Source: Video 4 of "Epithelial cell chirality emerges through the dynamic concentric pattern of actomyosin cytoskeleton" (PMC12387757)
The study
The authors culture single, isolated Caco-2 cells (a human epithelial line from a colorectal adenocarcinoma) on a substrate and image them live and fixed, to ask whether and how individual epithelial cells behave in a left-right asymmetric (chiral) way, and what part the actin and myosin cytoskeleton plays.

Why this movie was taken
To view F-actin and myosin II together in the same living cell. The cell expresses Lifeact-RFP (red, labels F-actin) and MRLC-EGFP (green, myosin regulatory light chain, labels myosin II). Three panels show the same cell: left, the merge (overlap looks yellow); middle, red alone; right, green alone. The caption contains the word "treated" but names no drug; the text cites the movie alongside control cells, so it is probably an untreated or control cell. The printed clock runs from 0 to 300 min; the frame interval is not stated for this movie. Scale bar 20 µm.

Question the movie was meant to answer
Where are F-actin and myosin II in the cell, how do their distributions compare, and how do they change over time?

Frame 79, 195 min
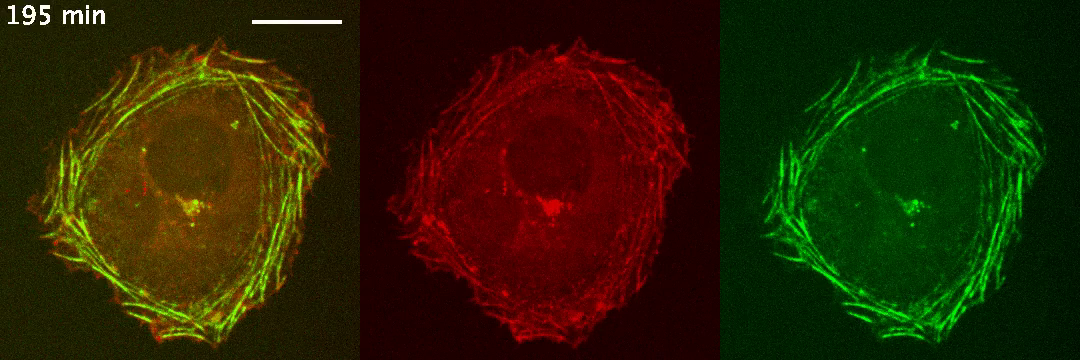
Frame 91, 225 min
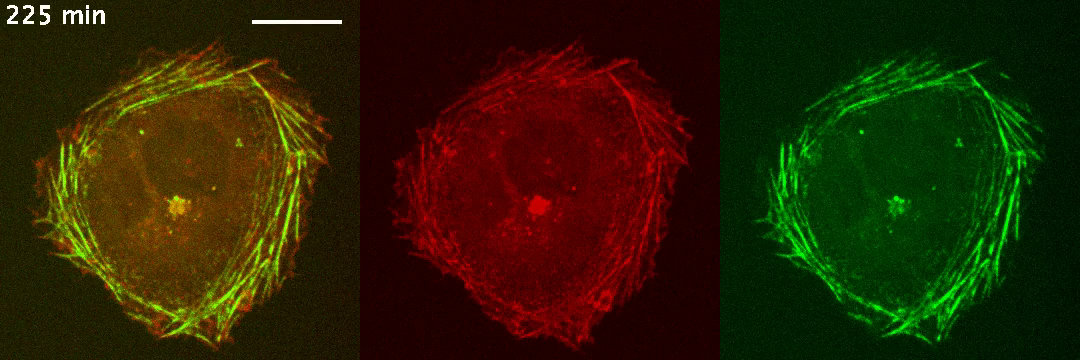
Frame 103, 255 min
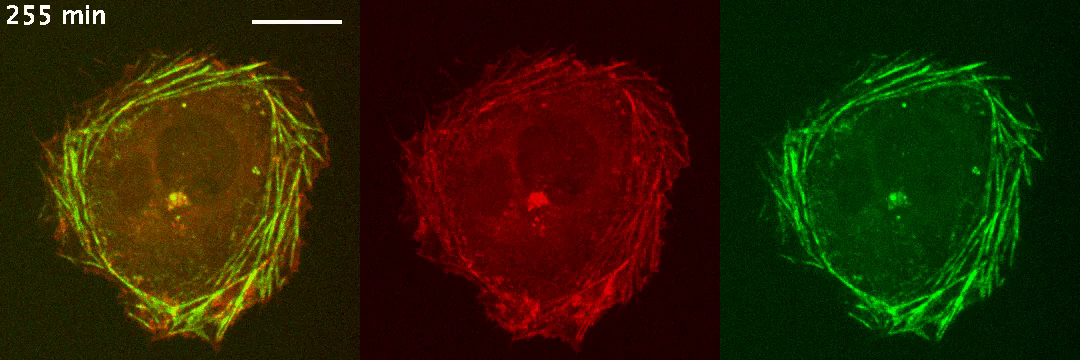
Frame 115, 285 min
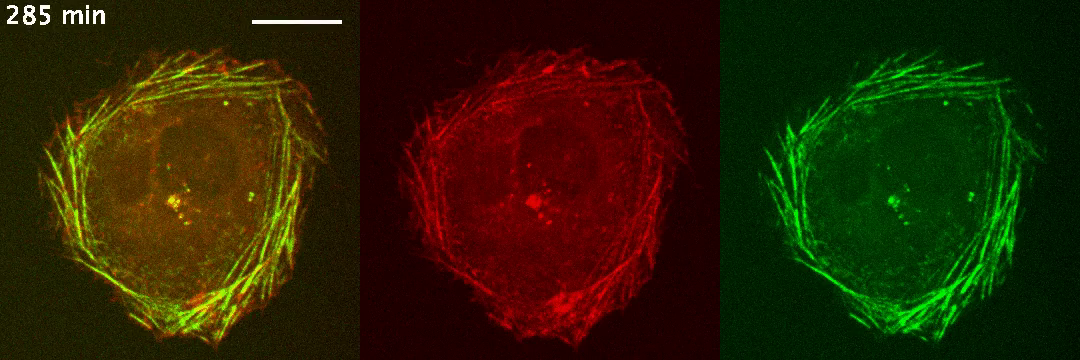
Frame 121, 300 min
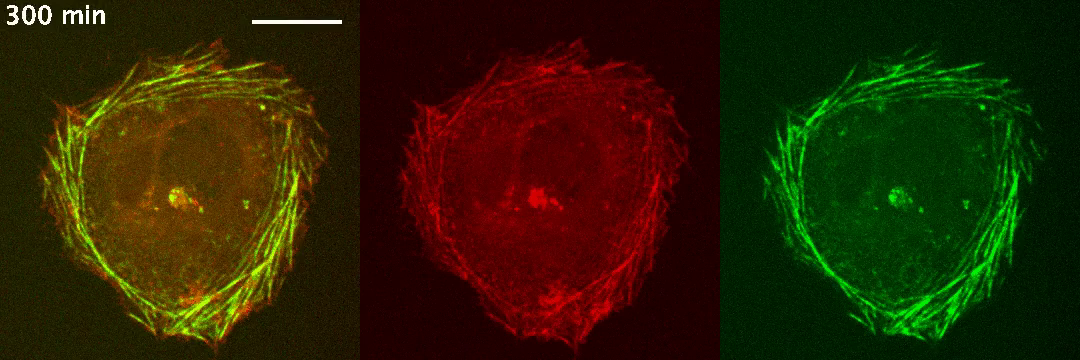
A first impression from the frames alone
Angular speed may peak in a ring: slow centre, fast annulus, stationary belt. Seen in frames: late in the movie the spot beyond the upper nucleus covers about 8-11 µm in its fast intervals, and the MRLC cloud at the left covers about 5 µm per 15 min at its radius. From the earlier notes, central texture turns only a few degrees per 15 min at 255-300 min, the perinuclear cluster hardly moves, and the outer belt barely turns. Rough angles about the cell centre for the outer tracers are around 15 degrees per 15 min. Inference: rigid rotation would give one angular speed, and drive at the centre would give a profile falling outward. A peak near the inner edge of the belt instead suggests force applied there, or a slipping layer at a different height. The tracers are few and not all simultaneous; the MRLC doublet on the right is slower.

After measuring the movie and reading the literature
Cell contents turn fastest between nucleus and belt
In one gut epithelial cell the outer actin-myosin belt stays still and the nucleus turns slowly late in the movie, while three tracked bright structures between them circle several times faster, a pattern the source paper already measures and models.

The cell has an outer belt of actin and myosin bundles, an off-centre nucleus and a few bright structures carrying the myosin label. The movie is 21 images at 15 min spacing. The first reader proposed that angular speed peaks in a ring inside the belt.

What argues against a sharp peak comes first. Texture just inside the belt gives a late peak in green only, with bootstrap limits that include the interior value; red, and the movie before 195 min, show none. Late in the movie a myosin cloud at about 20 µm and a doublet at about 15 µm turn equally fast. An early spot near the inner edge turned slowly while moving largely inward. The nucleus is slow only late. My method found no ring peak in two lattice light-sheet movies.

What holds is narrower. The belt does not turn: 0-0.5° per 15 min. From 195 to 300 min, 3 of 3 tracers between nucleus and belt outrun the nucleus: upper spot up to 22° per step, left cloud 11.3-12.2° and right doublet 8.9-10.0° on average, against 2.4-3.1° for the nucleus position, whatever centre is used. The spot's steps reach 7-8 µm, not 8-11. The method recovers an implanted ring peak and does not invent one from a flat profile. So 'still belt, fast annulus, slow nucleus' is confirmed for this period of one cell; 'peak at the belt's inner edge' is not resolved, and a broad plateau fits as well.

The best explanation is that the dorsal actomyosin ring, which expansion microscopy places just inside the ventral belt, drags cytoplasm and nucleus clockwise over anchored ventral fibres. That is inferred: this file has no height axis and no test of where force acts. In one blebbistatin cell measured the same way nothing turns. Motor transport remains open for the bursting spot.

The idea is in the source paper. Fig 6C-D plots angular velocity peaking near the ring's inner edge; the text infers that the driving force lies there; debris in the ring outruns the nucleus about threefold; the model gives about 20 deg/h inside and 80 at the edge. Other chirality papers opened concern fibroblast and keratinocyte swirling, without this profile in the passages read.

This movie adds rough agreement from myosin-labelled tracers in one more cell. Low interest.

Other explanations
(1) Rigid rotation of everything inside the belt plus tracer noise: about 10%. Against: 3 of 3 late tracers outrun the nucleus, whatever centre is used. For: bootstrap ranges of the ring correlation overlap the interior; before 195 min the nucleus is not slow.

(2) Spots moved by motors along microtubules: about 15% for the upper spot's burst. For: bursts and pauses. Against: every step of the tracked spots is clockwise, and a diffuse MRLC cloud moves similarly. Microtubules are not labelled; untested.

(3) Broad plateau, not a peak: angular speed raised across the whole annulus outside the nucleus, with the off-centre nucleus slow for its own reasons: about 30%, compatible with the best explanation. For: cloud and doublet equal at 20 and 15 µm; the upper spot's fast steps coincide with passing above the nucleus.

(4) Projection: static belt structure leaks into the 17-24 µm bins and lowers the rate there. Methods describe 7-slice maximum projections for Figs 1-2; Video 4 is not named. May explain the missing red peak; untested.

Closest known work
PMC12387757 (source, opened): same cell line, same radial profile and same inference, plotted for 4 control and 4 SMIFH2 cells from Lifeact PIV. Left as new: only that MRLC-positive tracers in one further cell roughly agree.
PMC9922260 (opened, passages): fibroblasts on circular islands, anticlockwise actin swirling; fibre tilt against distance from the edge; no angular-speed profile in the passages read.
PMC6432717 (opened, passages): nuclei follow chiral actin swirling in fibroblasts and latrunculin-treated keratinocytes; no radial speed profile in the passages read.
PMC6237597 (abstract opening only): nuclear rotation in Caco-2, attributed to actomyosin.
PMC4269833 (abstract only): active torque and chiral cortical flow in the worm zygote.

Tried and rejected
Circular-bin correlation alone: mixes belt and annulus because the belt is polygonal (inner edge 17-30 µm), so repeated in belt-scaled coordinates, where the ring peak was not resolved. Perinuclear cluster angle as a measure of the centre: too near the centre. Cell-centre choice as cause of the speed difference: rejected. Drift and repeated frames: rejected. Mean-intensity bleaching: small. LLSM repeat: no ring peak, but angular resolution is coarse at short lags, so reported as not resolved and not as refutation.

